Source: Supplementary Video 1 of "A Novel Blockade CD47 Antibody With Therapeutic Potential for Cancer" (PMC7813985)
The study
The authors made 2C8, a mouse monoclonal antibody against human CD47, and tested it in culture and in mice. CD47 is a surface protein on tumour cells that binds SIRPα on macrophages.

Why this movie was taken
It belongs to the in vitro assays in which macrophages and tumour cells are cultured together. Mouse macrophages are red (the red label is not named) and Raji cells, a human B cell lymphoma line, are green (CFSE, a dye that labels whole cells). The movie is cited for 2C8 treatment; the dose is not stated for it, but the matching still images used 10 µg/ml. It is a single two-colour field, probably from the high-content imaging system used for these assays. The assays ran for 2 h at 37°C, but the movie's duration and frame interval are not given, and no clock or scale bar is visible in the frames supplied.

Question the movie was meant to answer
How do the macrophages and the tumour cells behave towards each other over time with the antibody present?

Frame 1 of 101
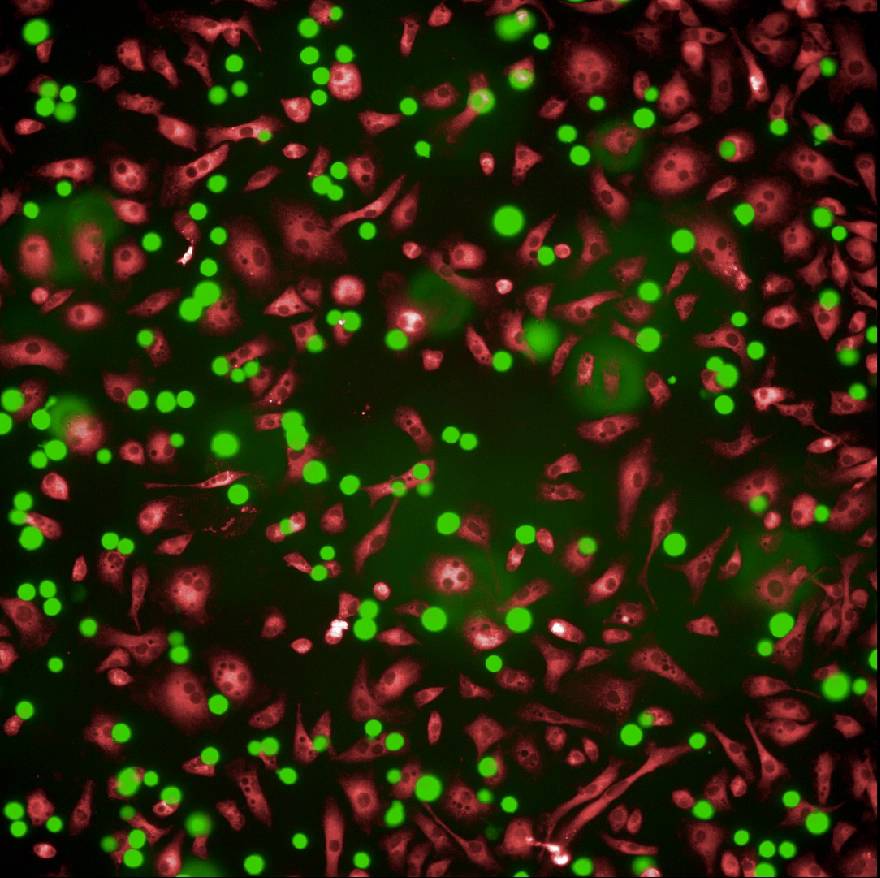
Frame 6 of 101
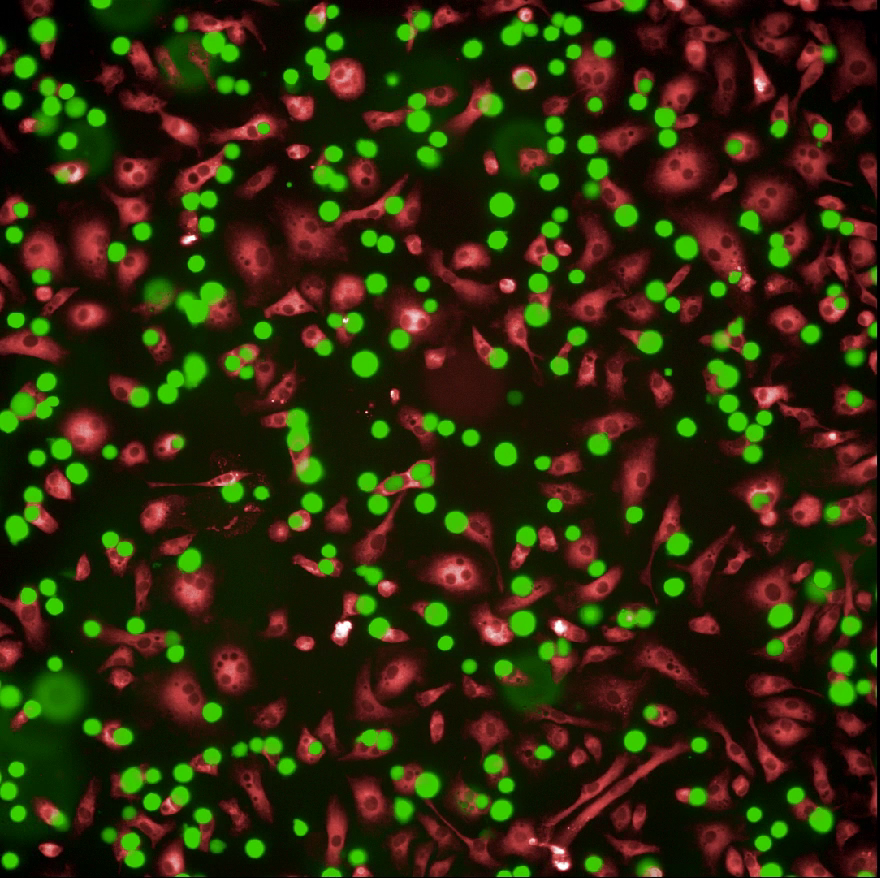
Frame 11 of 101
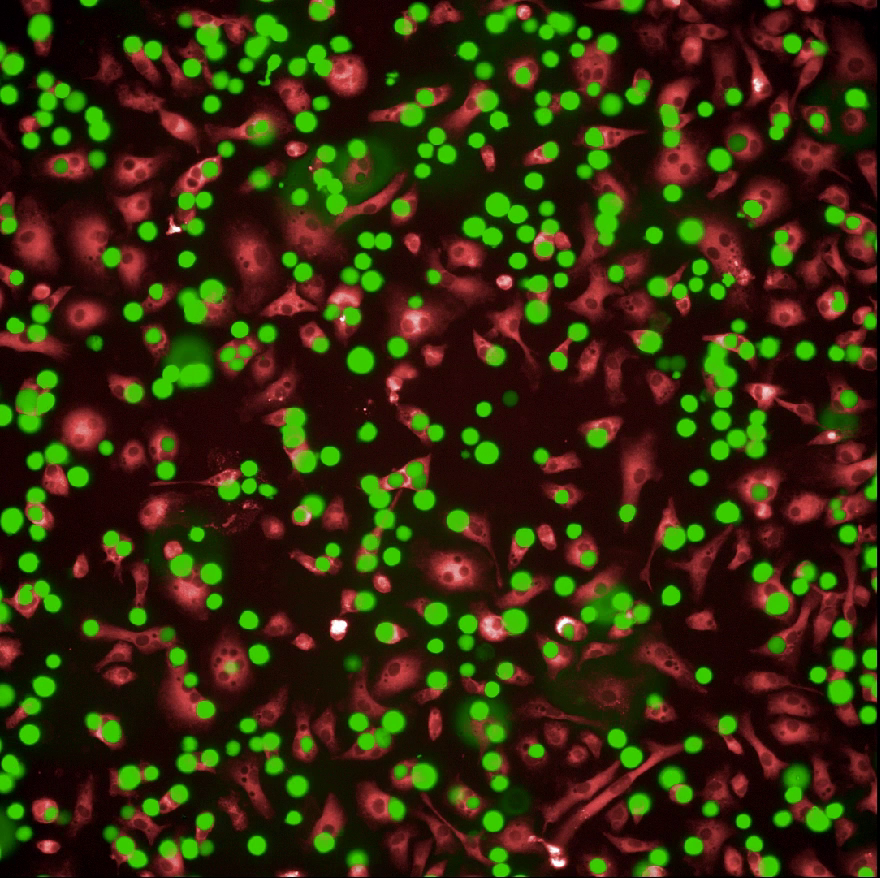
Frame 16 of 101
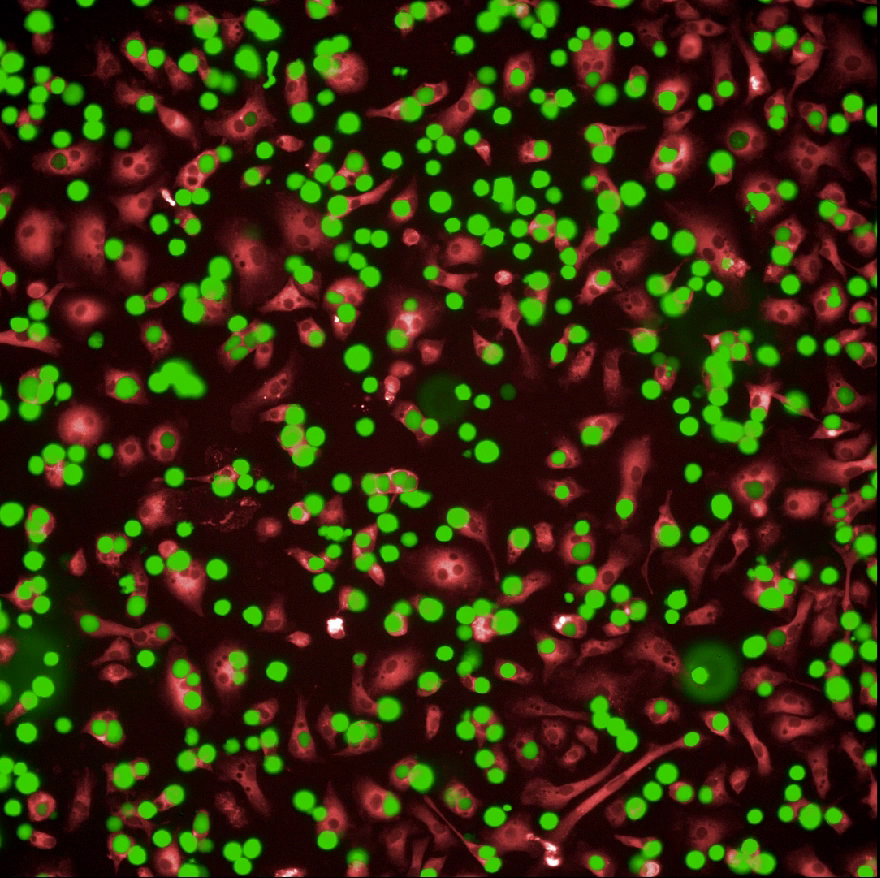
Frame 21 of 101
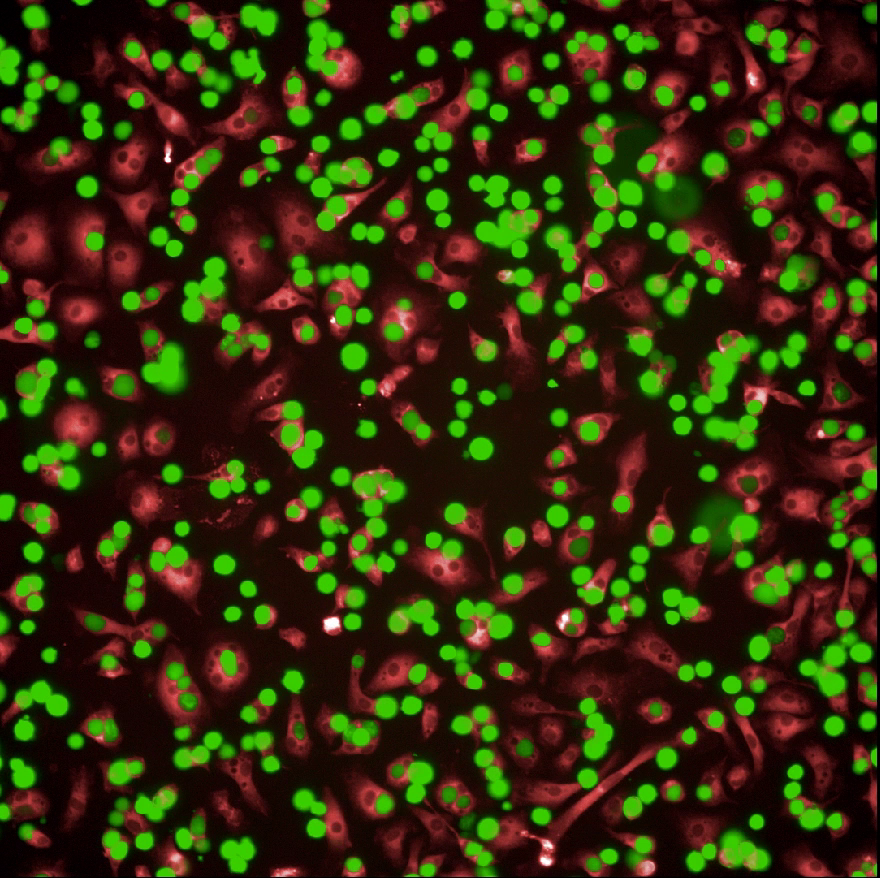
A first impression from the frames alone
A Raji cell is held for most of the movie before its CFSE falls. Frames: this small macrophage already has a Raji cell at its edge at frame 1, overlaps it by about frames 9-17, and keeps it bright within its outline until about 83-86. The CFSE then drops and the macrophage elongates. Other prey dims within roughly ten frames of being bordered. Inference: the cup may have stalled before closing on prey almost as large as the macrophage, or a sealed phagosome stayed neutral until a late trigger. Such a hold suggests a checkpoint between binding and maturation, and late respreading fits release of cortical tension. An identity swap between sampled frames, or a Raji cell merely resting on top, remains possible.

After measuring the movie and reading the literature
Tumour cell waits on macrophage, then swallowed quickly
One lymphoma cell stayed attached to a small macrophage for about four fifths of the movie, then a ring of macrophage closed around it within a few frames and its green dye faded soon after, so in this one pair the long wait seems to come before swallowing and not inside the macrophage.

The tests that would decide the mechanism (z-stack, surface quencher, membrane or actin marker) cannot be run on this file. What follows concerns one pair, with the rest of the field for scale.

The first reader's description is right. A Raji cell touches a small macrophage at frame 1, overlaps it from about frame 7, remains bright to about frame 85 and then fades. Every-frame viewing and tracking show one continuous prey.

The red channel adds what the stills could not show. While the prey is held, macrophage red runs across its core, well above a free Raji cell. At about frame 80 this red begins to vanish from the core, and a bright ring rises around it, covering at least seven of eight sectors from frame 82. No threshold tried gave a ringed frame before 79. Corrected green stays at the ceiling to frame 85 and then falls. The seen order is attachment, enclosure in projection, dimming. That engulfment began only at about frame 80 is inferred.

So of the reader's ideas, a sealed phagosome waiting before a late trigger is unlikely for this pair; a prey resting on the macrophage or in a stalled or shallow cup fits. The reader's own refutation condition, a prey lying on top until just before fading, may thus have been met. Size as the cause found no support (rho 0.11, n=23), though the test is weak and the largest prey completed least often. The late change of shape is mainly a larger footprint as the ring forms; tension release is untested.

The field does not turn this pair into a rule. It is the longest of 23 completed holds (79 frames, median 21), but about a quarter of overlapping prey remained undimmed at 75 frames. The ring came before or with dimming in 13 of 23 events, after it in 3, and was not found in 7. Of the 13, 8 waited longer before the ring than after; 3 did the reverse, one staying bright for 38 frames inside a ring. A neighbouring macrophage gave one similar hold. Video 2, of unstated condition, had 15 overlaps and no dimming.

The source paper gives end-point stills and rates only. Variable time from contact to initiation, similar completion time and stalled cups were measured on beads, and loss of viability after anti-CD47-induced engulfment was filmed. What remains new is one long example on a Raji cell. The frame interval is unknown, so no minutes can be given.

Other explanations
1) Sealed phagosome staying bright until a late trigger: about 0.1 for this pair. Against: no red exclusion or ring before frame 79. For, elsewhere: the prey at x=285, y=525 is ringed from frame 6 and dims at 44, that at x=519, y=83 from 7 to 25, and that at x=385, y=559 from 56 to 69, so a bright ringed phase does occur.

2) Cup stalled because the prey is nearly as large as the macrophage: about 0.2, as one form of the best explanation. Size test did not support it: radius against hold, rho 0.11, p=0.62, n=23. Low power and biased by censoring; the largest third had fewest completed events (4 of 24, against 11 of 24 in the smallest), which leans the other way.

3) Identity swap: <0.03.

4) Display, focus or bleaching step at frames 80-86: <0.05; field red, sharpness and upper-quartile green of low-red Raji drift only slowly. The early fall of raw green (202 to 172) is colour blending: corrected green is flat.

5) Tension release and respreading: about 0.1, untested. The footprint grows as the ring forms, which engulfment itself would give.

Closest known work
Nearest: PMC8175083 (opened, passages). Live imaging split engulfment into binding, initiation and completion; contact-to-initiation time varies (about 300 s longer with sparse ligand), initiation-to-completion time does not differ significantly, and some cups stall. Same: variable wait, then quick engulfment. Differs: DNA-ligand beads, not antibody-treated tumour cells. Left as new: only one example, in frames not minutes, of a Raji cell held this long under an anti-CD47 antibody.

PMC5617392 (opened): time-lapse every 150 s of anti-CD47-induced engulfment of 697 lymphoblasts; over 90% had intact mitochondria when engulfed and almost all lost them afterwards. Same: change follows engulfment. Differs: JC-1 readout, U937 macrophages; no dwell time in the passages read.

PMC13111440 (opened, passages): fast Fcγ and slow complement uptake of opsonized thymocytes, as population indices.

PMC7948798 (search opening only, not opened): Fcγ cups form in 2-3 min; sinking uptake by complement receptor.

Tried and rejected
Other pairs near the central gap were looked at first; their contact or fading frames did not match. Prey size as cause: no correlation, low power. Identity swap: rejected. Global display or focus change: rejected. The exclusion-to-dimming lag of a check gave nan values and was replaced by the ring-sector measure, which found no ring in 7 of 23 events and a ring after dimming in 3. Generalising 'long wait before the ring, short lag after it' to the field: not supported as a rule (8 of 13). 'Other prey dims within about ten frames of being bordered': true for 9 of 12 other prey when bordering means a ring, not when counted from first overlap (median 21).

